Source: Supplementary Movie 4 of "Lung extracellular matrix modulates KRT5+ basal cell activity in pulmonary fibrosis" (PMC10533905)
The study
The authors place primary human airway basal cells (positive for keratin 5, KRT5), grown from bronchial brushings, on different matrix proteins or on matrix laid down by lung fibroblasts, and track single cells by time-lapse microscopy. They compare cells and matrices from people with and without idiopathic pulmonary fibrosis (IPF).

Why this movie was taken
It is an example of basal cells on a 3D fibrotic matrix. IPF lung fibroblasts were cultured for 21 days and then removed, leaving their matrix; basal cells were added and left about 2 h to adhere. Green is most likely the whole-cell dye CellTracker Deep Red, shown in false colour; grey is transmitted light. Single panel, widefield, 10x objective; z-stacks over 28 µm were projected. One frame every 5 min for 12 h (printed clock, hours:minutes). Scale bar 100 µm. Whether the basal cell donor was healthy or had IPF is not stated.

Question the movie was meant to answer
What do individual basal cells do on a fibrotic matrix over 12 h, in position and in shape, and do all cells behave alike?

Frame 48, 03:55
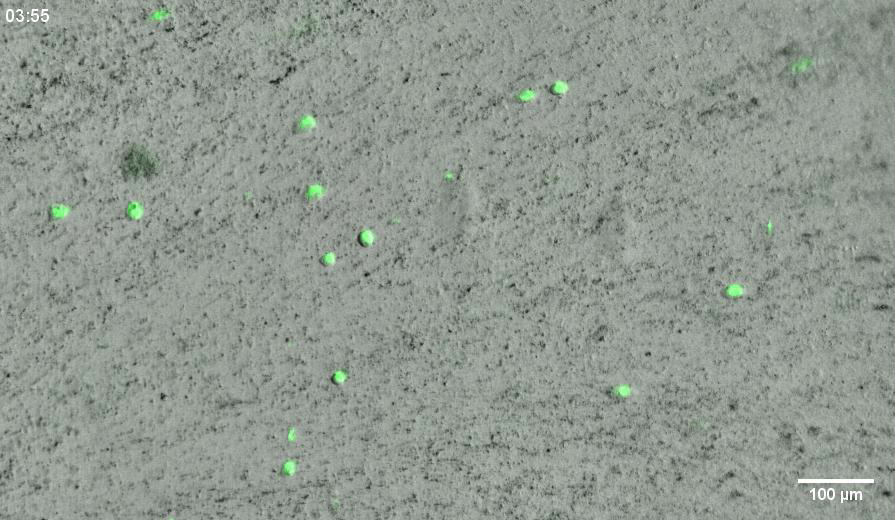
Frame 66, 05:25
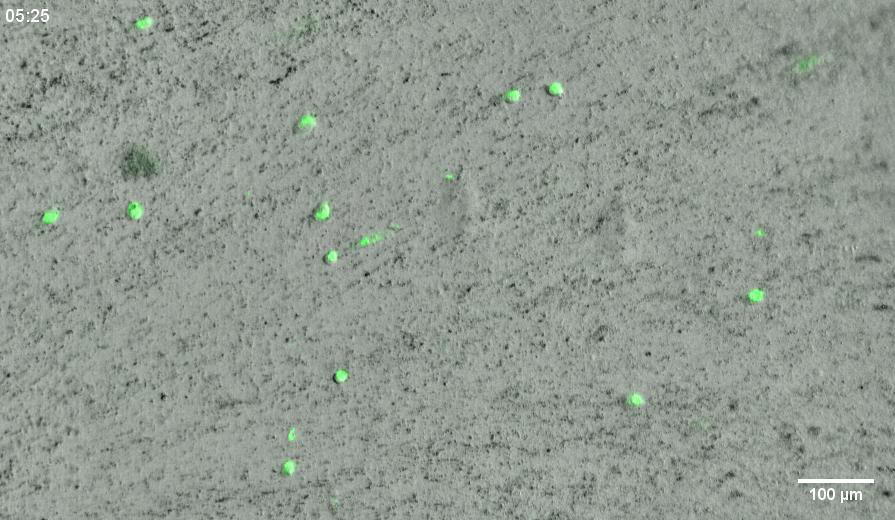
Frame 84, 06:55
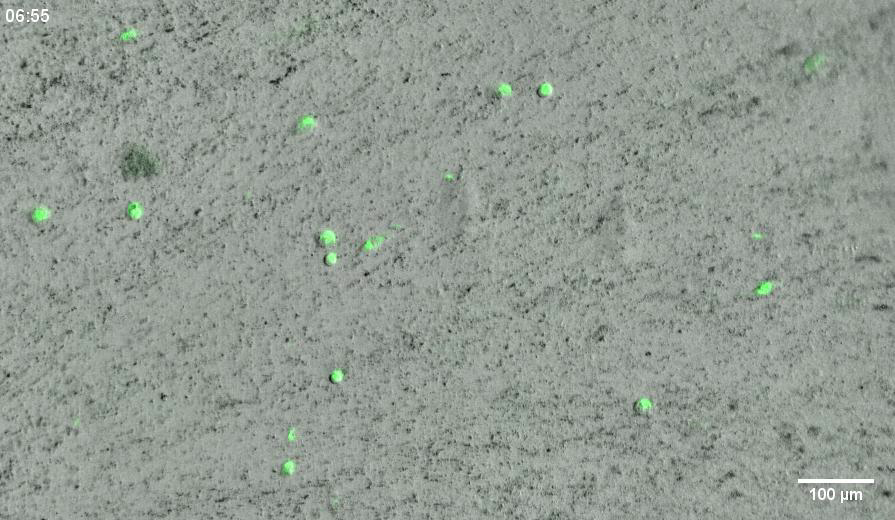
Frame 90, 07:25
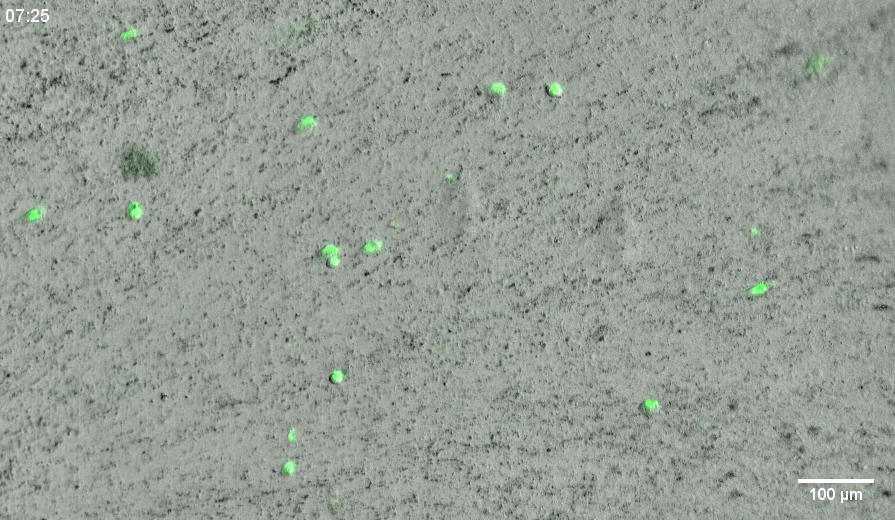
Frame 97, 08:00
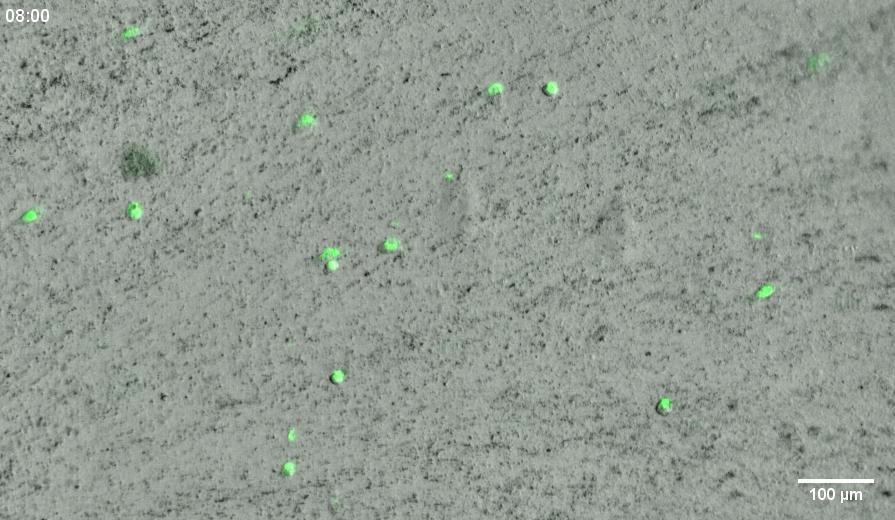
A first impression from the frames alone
A matrix-bound deposit seems to be drawn toward the spread cell and to relax afterwards, a possible readout of traction. Seen: the deposit is present from the first frame, before the central cell reaches it. By eye in the fixed-crop close-ups it sits several micrometres (roughly 5-10) lower, toward the cell axis, while the cell is thin and appears joined to it (about 04:45-07:10). It returns most of the way to its old place after the cell contracts and leaves (07:25 onward). A second speck nearby, beside the smooth oval patch, does not shift in step, which argues against stage drift. Established: spread cells pull on fibrillar matrix through integrins, and elastic matrix recoils on release. Inference: the flattened, nearly non-travelling state may be when this cell pulls hardest, so it would be a working state and not a pause. The notes treat the matrix as still and the deposit as inert. The shift is small and read by eye, and overlap of the cell tip with the spot could shift its apparent centre.

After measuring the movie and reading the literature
One lung basal cell tugs its surrounding matrix
In one movie, as one human airway basal cell flattened and stopped on matrix made by fibrotic lung fibroblasts, the matrix ahead of it was drawn up to several micrometres toward the cell, then slid back after the cell rounded up and left.

First, what is missing. No inhibitor, bead or stiffness test can be run on these files, so force and mechanism are untested. The one-sided measurement was made on one cell, speed was tested in two of eleven, and repetition in other movies is mixed or weak.

The observation itself holds. The dye colour is unreliable at this scale because the video stores it in 16-pixel blocks, but in brightness the deposit swings about 6 um toward the central cell's axis as the cell spreads, and goes most of the way back. An unlabelled granule beside it moves about 4 um toward the cell and returns; granules on the other side and far patches hardly move. The reader's refutation test therefore does not refute it.

The matrix ahead of the cell shifts toward it out to about 160 um along the streaks, and hardly to the side. In this single episode the shift follows cell shape overall (rho -0.85; shifted-series extremes 0.70), and a smaller shift of opposite sign appears once the cell has passed to the other side. An imposed shift was recovered accurately. Pulling on a largely recoverable matrix is the simplest reading. Convergent fields appear by eye round other cells, but the ring average is inward above background in only 4 of 11 live cells and outward in 2. That measure mixes neighbours and hides steady pull, so it neither establishes nor excludes a general behaviour. In Movie 2 some granules move toward the cell, others away, most not at all; in Movie 3 the excess is 0.07 pixel.

The claim that the flattened pause is the hardest-working state stays undecided. The largest shift does fall when this cell is long and nearly stopped, but it drops threefold at f69, when the cell is at its longest, and again by f83. Compact cell D has the largest ring value while nearly stopped, but lies in a region that drifts. Two other cells do pull more when longer.

The source paper tracks cells; Figures 4 and 5, the Supplementary Information and the passages read report no matrix deformation. Nearest is slingshot migration on synthetic fibres (PMC6414652); here there is no jump. What remains new is one example in an airway basal cell on IPF fibroblast matrix, and the use of transmitted light in such movies as a displacement readout. A one-sided test of every cell in the raw control and IPF stacks, with blebbistatin, is the next step.

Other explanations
Stage or frame drift (under 0.01): far patches still. Tip overlap or colour smear as whole cause (about 0.05): real for the dye centroid, but the granule and patch move too. Debris stuck to the membrane (about 0.1 for the deposit itself): cannot give a graded field to 160 um. Passive creep or media disturbance of a loose matrix region (about 0.1 as main cause, 0.4 as contributor): a large area at upper centre-left shifts about 1 px over hours and Methods mention matrix displacement by stage movement; timing, on-axis direction and sign change argue against it for the central cell. It could inflate cell D and the cells in that region. Optical halo of the cell (about 0.05 here; open for Movies 2 and 3): three non-moving bright cells show no ring change, but the time-median reference would also hide a constant pull or halo, so that control is weak. The deposit's pre-contact rise may be cell D's pull (inference).

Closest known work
Nearest: PMC6414652 (opened by passages). Cells on aligned deformable synthetic fibres stay stagnant while stretching the matrix, then recoil and jump. Same: stagnant elongated phase with matrix drawn in, release, travel. Differs: mesenchymal cells and synthetic matrix there; here release is gradual, no jump. PMC9098560 (opened by passages): bladder cancer cells push and pull collagen fibres by micrometres, elongated or rounder. PMC6478854 (abstract only): fibroblast contractions make far-reaching deformation fields in collagen. Left as new: one example in an airway basal cell on decellularised IPF fibroblast matrix. Ten searches gave no direct match, which is not proof of absence.

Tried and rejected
Results against or not supporting the reading. Ring average, the same measure for all 11 live cells: mean above the cell-free 95th percentile (0.077 px) in 4 (A 0.10, U2 0.10, D 0.60, F 0.12), within it in 5 (right edge -0.07, U1 0.00, L 0.06, E 0.04, central 0.05), and clearly outward in 2 (C -0.13, P2 -0.27); the central cell ranges from -0.70 to +0.42. The ring mixes neighbours' fields and subtracts any steady pull, so I used a one-sided patch for the central cell, chosen after seeing the map. The same patch test was not run on other cells. Cell D's same-place value without D is -0.33 px, not zero, showing a regional offset. Movie 2 ring average came out outward (-2.4 px), apparently cell halo, and granules there are mixed. First Movie 3 run failed, redone in 32. Deposit dye centroid rejected. Slingshot jump not seen. Lag scan flat near zero (-0.868 at a 2-frame shift, -0.852 at none), so no lead or lag is claimed.

